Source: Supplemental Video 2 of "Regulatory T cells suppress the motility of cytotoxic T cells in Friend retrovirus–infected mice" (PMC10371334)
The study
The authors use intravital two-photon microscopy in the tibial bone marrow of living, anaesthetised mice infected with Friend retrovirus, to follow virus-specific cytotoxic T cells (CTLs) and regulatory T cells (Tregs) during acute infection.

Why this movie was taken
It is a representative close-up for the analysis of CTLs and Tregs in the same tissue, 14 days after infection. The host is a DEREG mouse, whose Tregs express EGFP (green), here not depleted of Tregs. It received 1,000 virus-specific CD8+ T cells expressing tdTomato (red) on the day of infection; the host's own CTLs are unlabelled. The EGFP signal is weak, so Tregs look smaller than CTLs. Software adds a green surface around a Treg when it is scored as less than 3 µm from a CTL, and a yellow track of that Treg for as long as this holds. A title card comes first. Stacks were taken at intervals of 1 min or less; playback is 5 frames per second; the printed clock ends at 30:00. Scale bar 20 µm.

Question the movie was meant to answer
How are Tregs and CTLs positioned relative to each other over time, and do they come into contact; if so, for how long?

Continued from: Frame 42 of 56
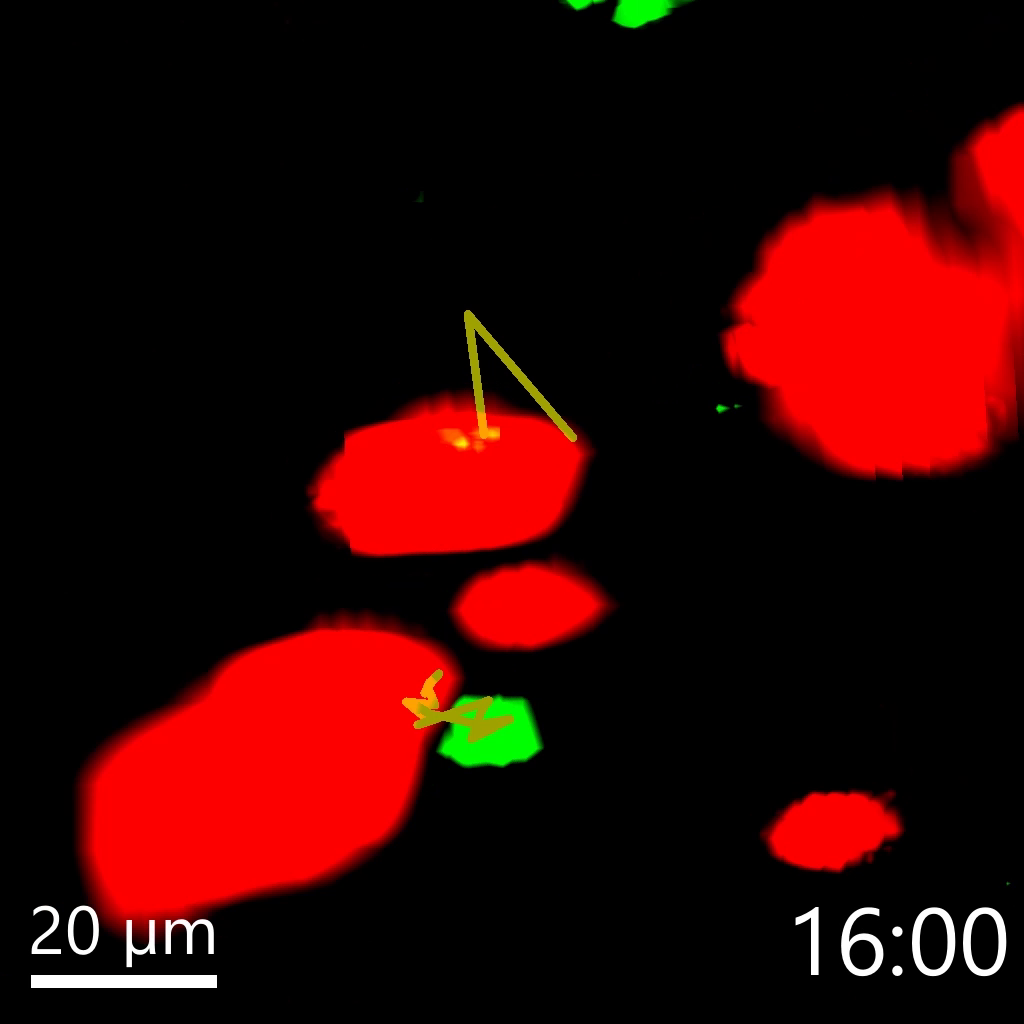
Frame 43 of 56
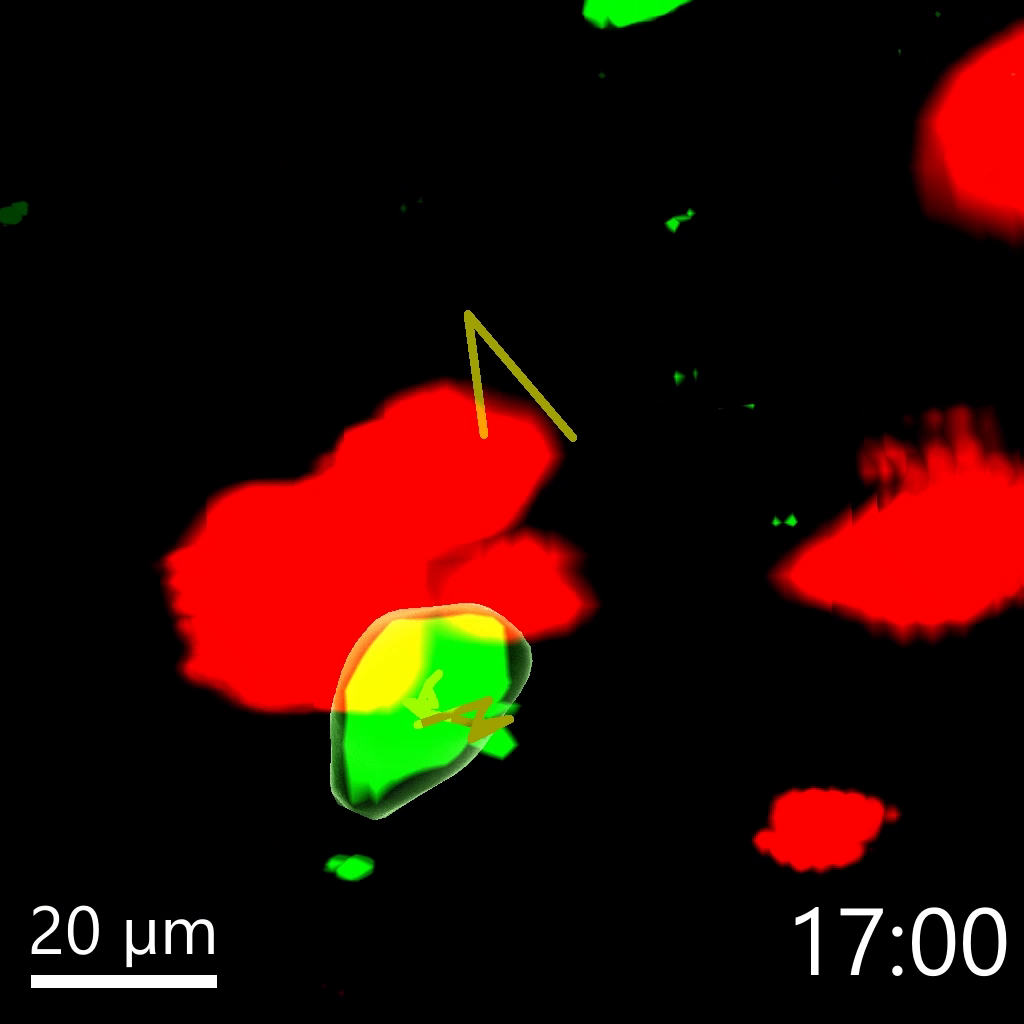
The long Treg-CTL association probably never broke: after one unscored minute, a full-sized Treg is back at the same site and scored within 3 µm. Missed detection or a brief shift in depth is the simplest reading for a cell that had barely moved for 15 minutes, although a second Treg arriving at the same spot cannot be excluded. The small EGFP body seen at 16:00 still pokes out beside the Treg, so it was probably a separate object and not the shrunken Treg.

The large CTL mass has moved on by about 18 µm in the direction it came, and now abuts the upper CTL while exposing the Treg at its edge. It looks like a mobile CTL, or a small group, crossing a patch whose own cells hardly move. The Treg overlaps both this mass and the small CTL, so it may reach two CTLs at once, and the scoring could refer to either. The mass's step is brisk, but a companion recording of CTLs at this stage shows occasional one-minute steps of that size, so crawling alone could explain it. EGFP specks on the upper CTL are gone.

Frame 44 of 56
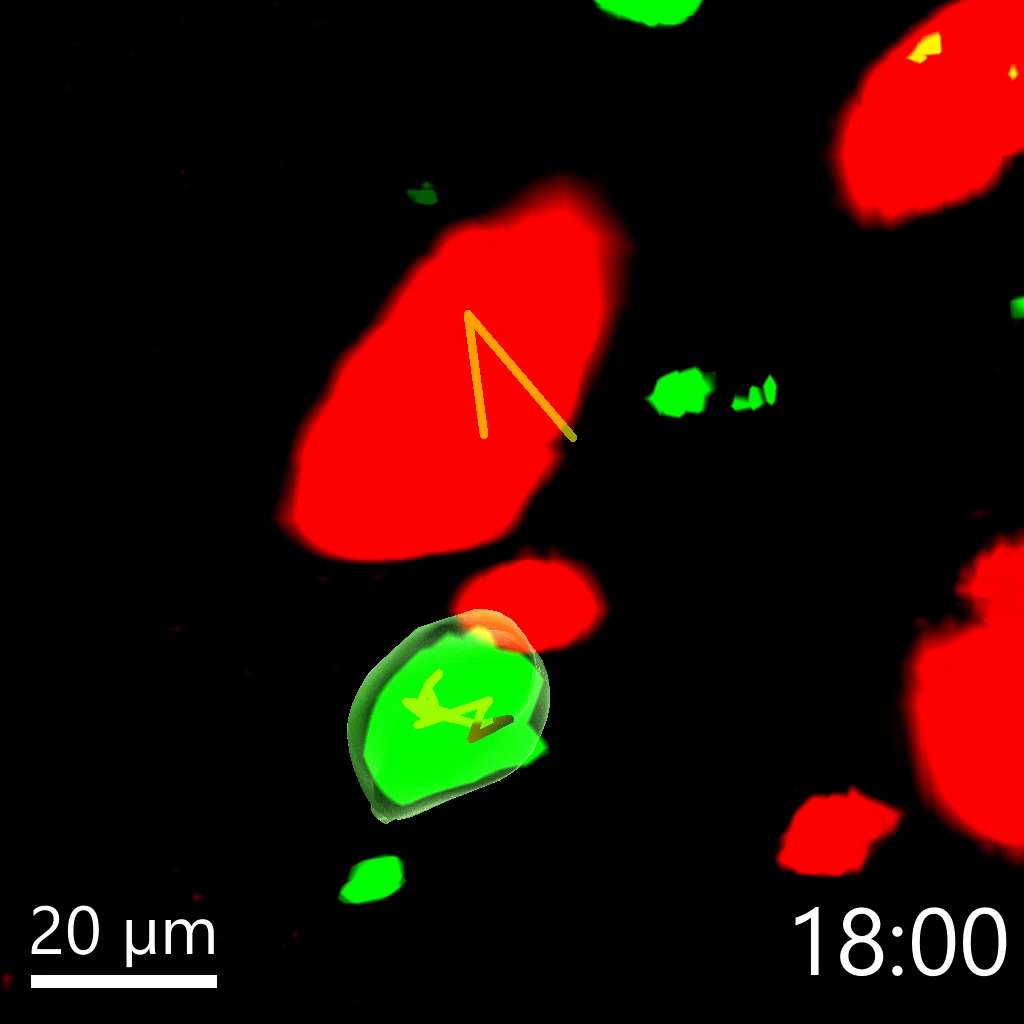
The Treg stays with the small CTL while the passing CTL mass leaves it, so the two-CTL arrangement of 17:00 was brief. By 18:00 that mass lies over the upper CTL and extends beyond it, as one smooth body whose near edge is roughly 6 µm from the Treg. At nearly 50 µm long it must still be more than one CTL: the upper one, which had held its place until now, and the newcomer. The Treg is scored for a second minute since the 16:00 gap, which strengthens the view that the association did not truly break there. It spans 18 minutes with that one gap, though this CTL has been distinguishable only since about 7:00-8:00.

The Treg, the small CTL and the EGFP body below all shift about 2 µm the same way, probably drift, so the pair is nearly stationary. Overlap has shrunk to a corner, as it has before. Adhesion would explain this, but so would two arrested cells sharing a niche. EGFP signal brightens beside the enlarged mass, at a site where it has flickered since the start, and specks appear over a distant CTL, all unscored.

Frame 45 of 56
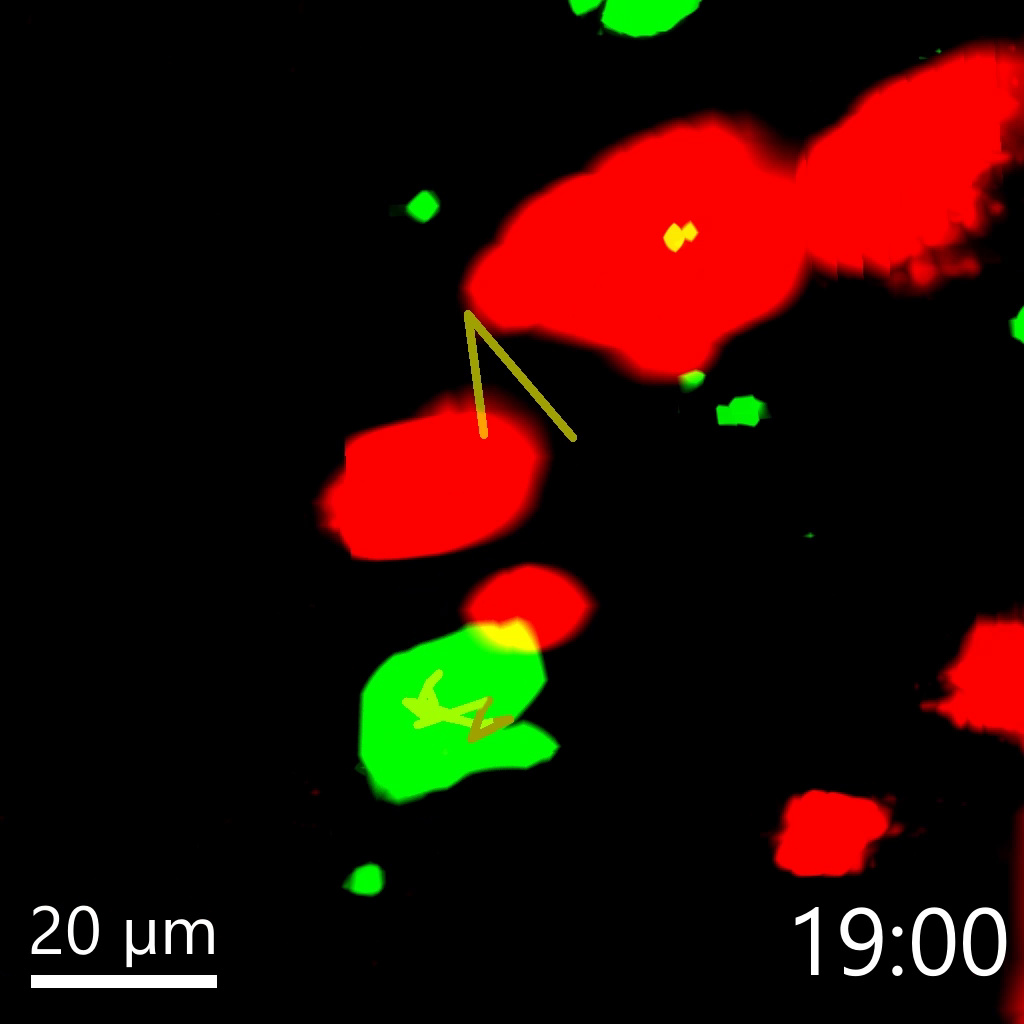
The Treg stays at its site with the small CTL, but the pair is no longer scored at 19:00, even though their projected overlap is as wide as a minute earlier or wider. Unlike at 16:00, the Treg is plainly present, so it has not left; the cells may have separated beyond 3 µm in depth, or segmentation may have failed. Projected overlap is therefore a poor measure of contact, which weakens my use of its width as a sign of a changing interface. The encounter may have paused or ended, and scored closeness now stands at about 18 minutes with one gap.

The passing CTL mass emerges beyond the upper CTL and abuts a CTL group farther away, leaving the upper CTL at its old place, about 8 µm from the Treg. Since 16:00 the mass has covered about 70 µm in a steady direction, some 23 µm/min, which is very fast for a CTL; its large outline may hold more than one cell. Its association with the Treg was a matter of minutes, while the Treg, the small CTL and the upper CTL stayed put. Small EGFP bodies overlap or touch the passing mass, but none is scored.

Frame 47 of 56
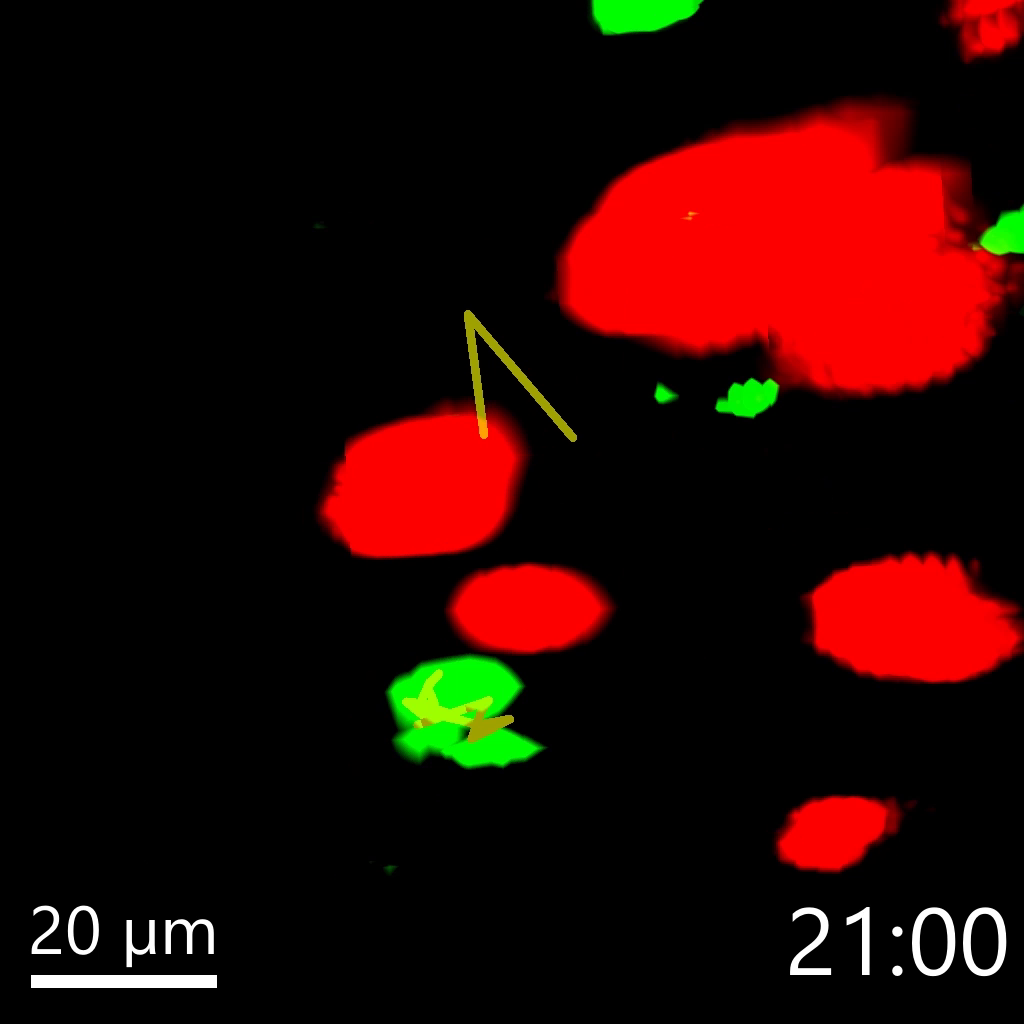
The Treg and its small CTL remain neighbours, but close association now looks interrupted: the Treg's track has gained nothing since 18:00, making three successive time points without scoring. Their projected overlap narrows to a border at 20:00 and to a gap of about 1 µm at 21:00. Because that gap is still under 3 µm in the plane, separation in depth or failed segmentation must explain the missing score.

The small CTL lengthens without leaving its place, so the visible withdrawal is on the Treg side. EGFP there shrinks at 21:00 into an upper body and a lower sliver, again suggesting two objects. Two small EGFP bodies elsewhere also vanish, so reduced detection may account for part of this; it is not evidence of Treg death.

A CTL advances from the field's edge, its front moving about 14 µm in two minutes, an ordinary crawling speed of near 7 µm/min. The two upper CTL masses merge again, and EGFP overlapping them at 20:00 is almost gone by 21:00, without scoring.

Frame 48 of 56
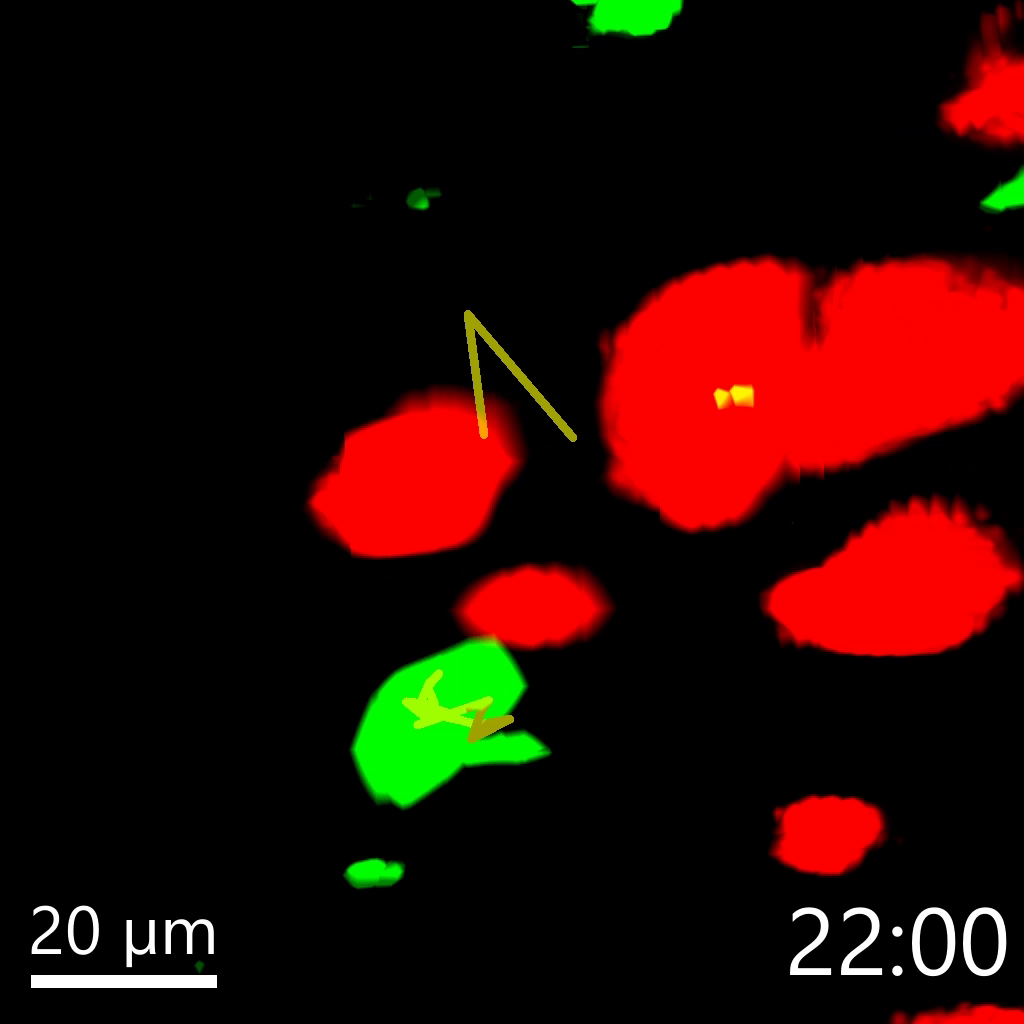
The Treg is back against its small CTL after the apparent withdrawal at 21:00, so the pair has again stayed together more than the scoring suggests. The Treg's body refills to about 20 µm long, its tip meets the CTL's border, and the CTL has barely moved. Most of the regained signal lies on the side away from the CTL, and another dim EGFP body below brightens too. Fluctuating detection or depth therefore explains the shrinkage better than real retreat, and I leaned too far toward withdrawal. Still, the track gains nothing, so closeness under 3 µm remains unconfirmed for a fourth minute.

The large CTL mass shifts by roughly 13-16 µm while neighbouring CTLs hardly move, so this is not whole-tissue drift; a cleft now marks at least two cells. It covers the place where a small EGFP body lay, and EGFP specks persist there. That overlap arises from CTL displacement, with no sign of the EGFP body approaching. The CTL that entered earlier advances about 5 µm, a plausible crawling speed.

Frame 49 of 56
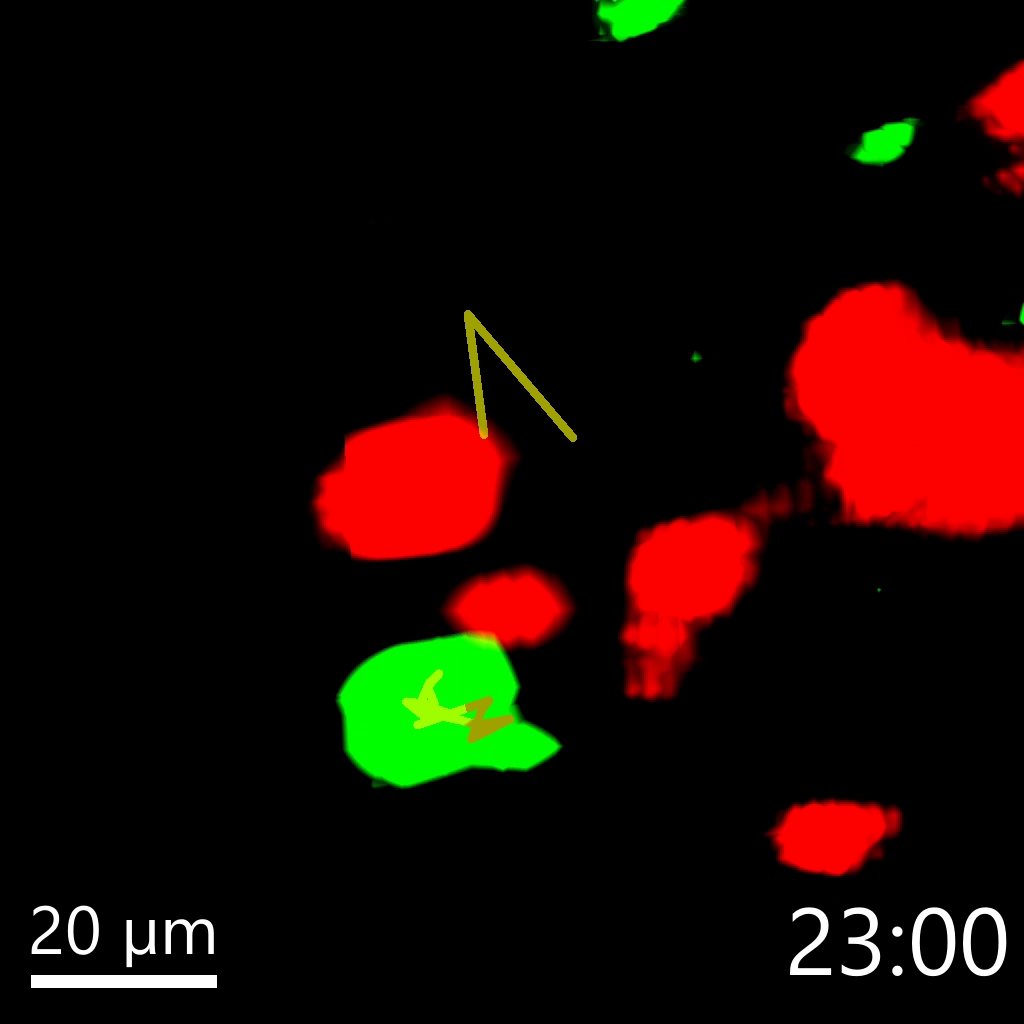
The Treg and its small CTL still hold together while the CTLs around them regroup again, which fits adhesion or a confining niche. Their projected overlap returns, and the Treg's body now runs into the neighbouring EGFP sliver, so its broader outline may be two objects merging as easily as one cell spreading. The CTL's far end draws in by about 4 µm while its end nearer the Treg barely shifts. The track gains nothing visible, so proximity under 3 µm stays unconfirmed for a fifth minute.

The large CTL mass withdraws by about 20 µm, leaving a tiny EGFP speck near where specks overlapped it. This supports overlap through CTL displacement. A compact CTL with a trailing lobe now lies about 6 µm from the small CTL, and a faint strand points back toward the mass. It may have pulled out of that mass, or be the CTL that entered earlier, although a shift of some 20 µm would be unusually fast. It remains roughly 10 µm from the Treg, so no new encounter begins.

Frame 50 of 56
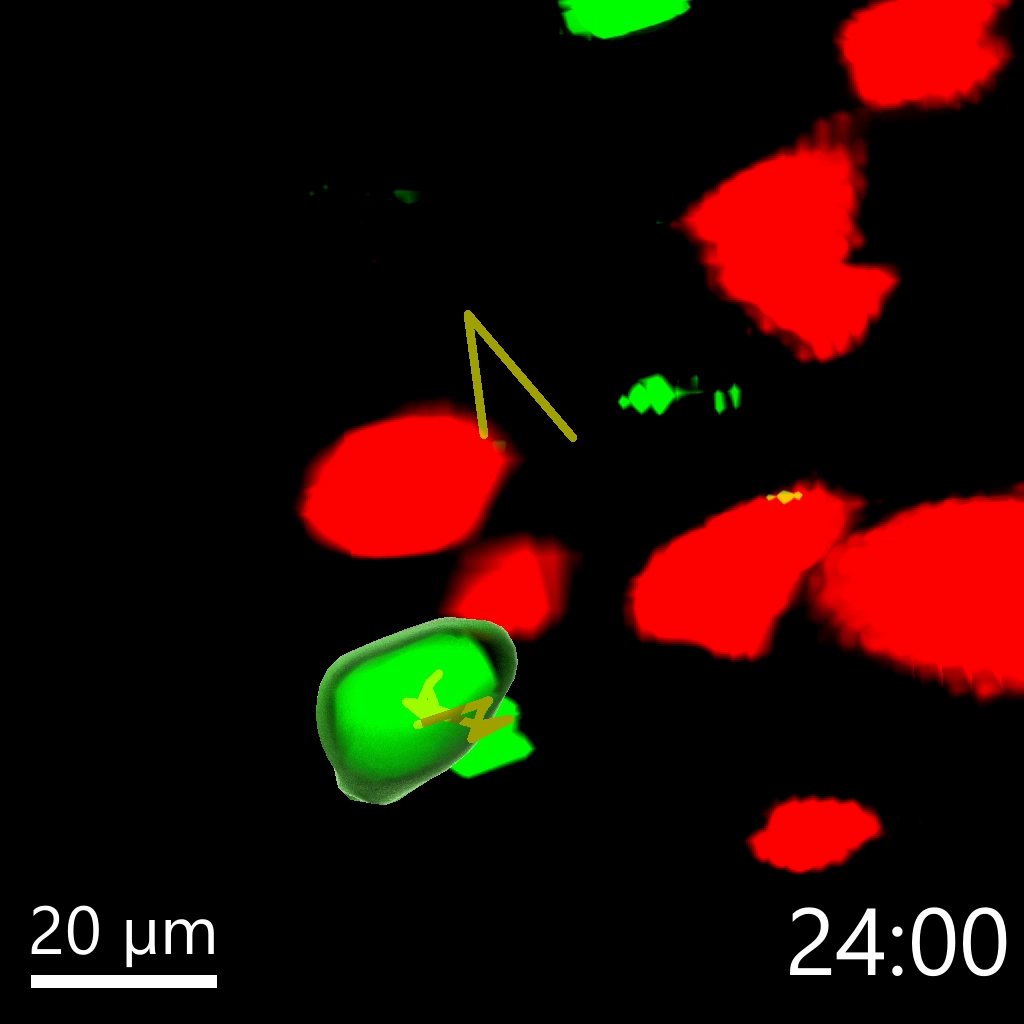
The Treg is again confirmed within 3 µm of a CTL after five unscored minutes. Since it and the small CTL never left their shared site, the 19:00-23:00 gap probably reflects marginal spacing in depth or weak EGFP rather than departure. The association now spans 24 minutes with two gaps, though continuous contact is unproven. The scored surface reaches the small CTL's lower border but leaves out the adjoining EGFP sliver, supporting two objects and making a spreading Treg less likely at 23:00. The CTL becomes more angular yet stays put, again fitting adhesion or confinement.

The surrounding CTLs regroup. The large mass is replaced by one body above and another below, probably as merged CTLs separate, though changing depth could contribute. The compact CTL loses its trailing lobe and lengthens toward the lower body, while its end nearer the pair stays in place; it is not approaching the Treg. EGFP fragments brighten between the CTLs and one overlaps the lengthened cell, but none is scored.

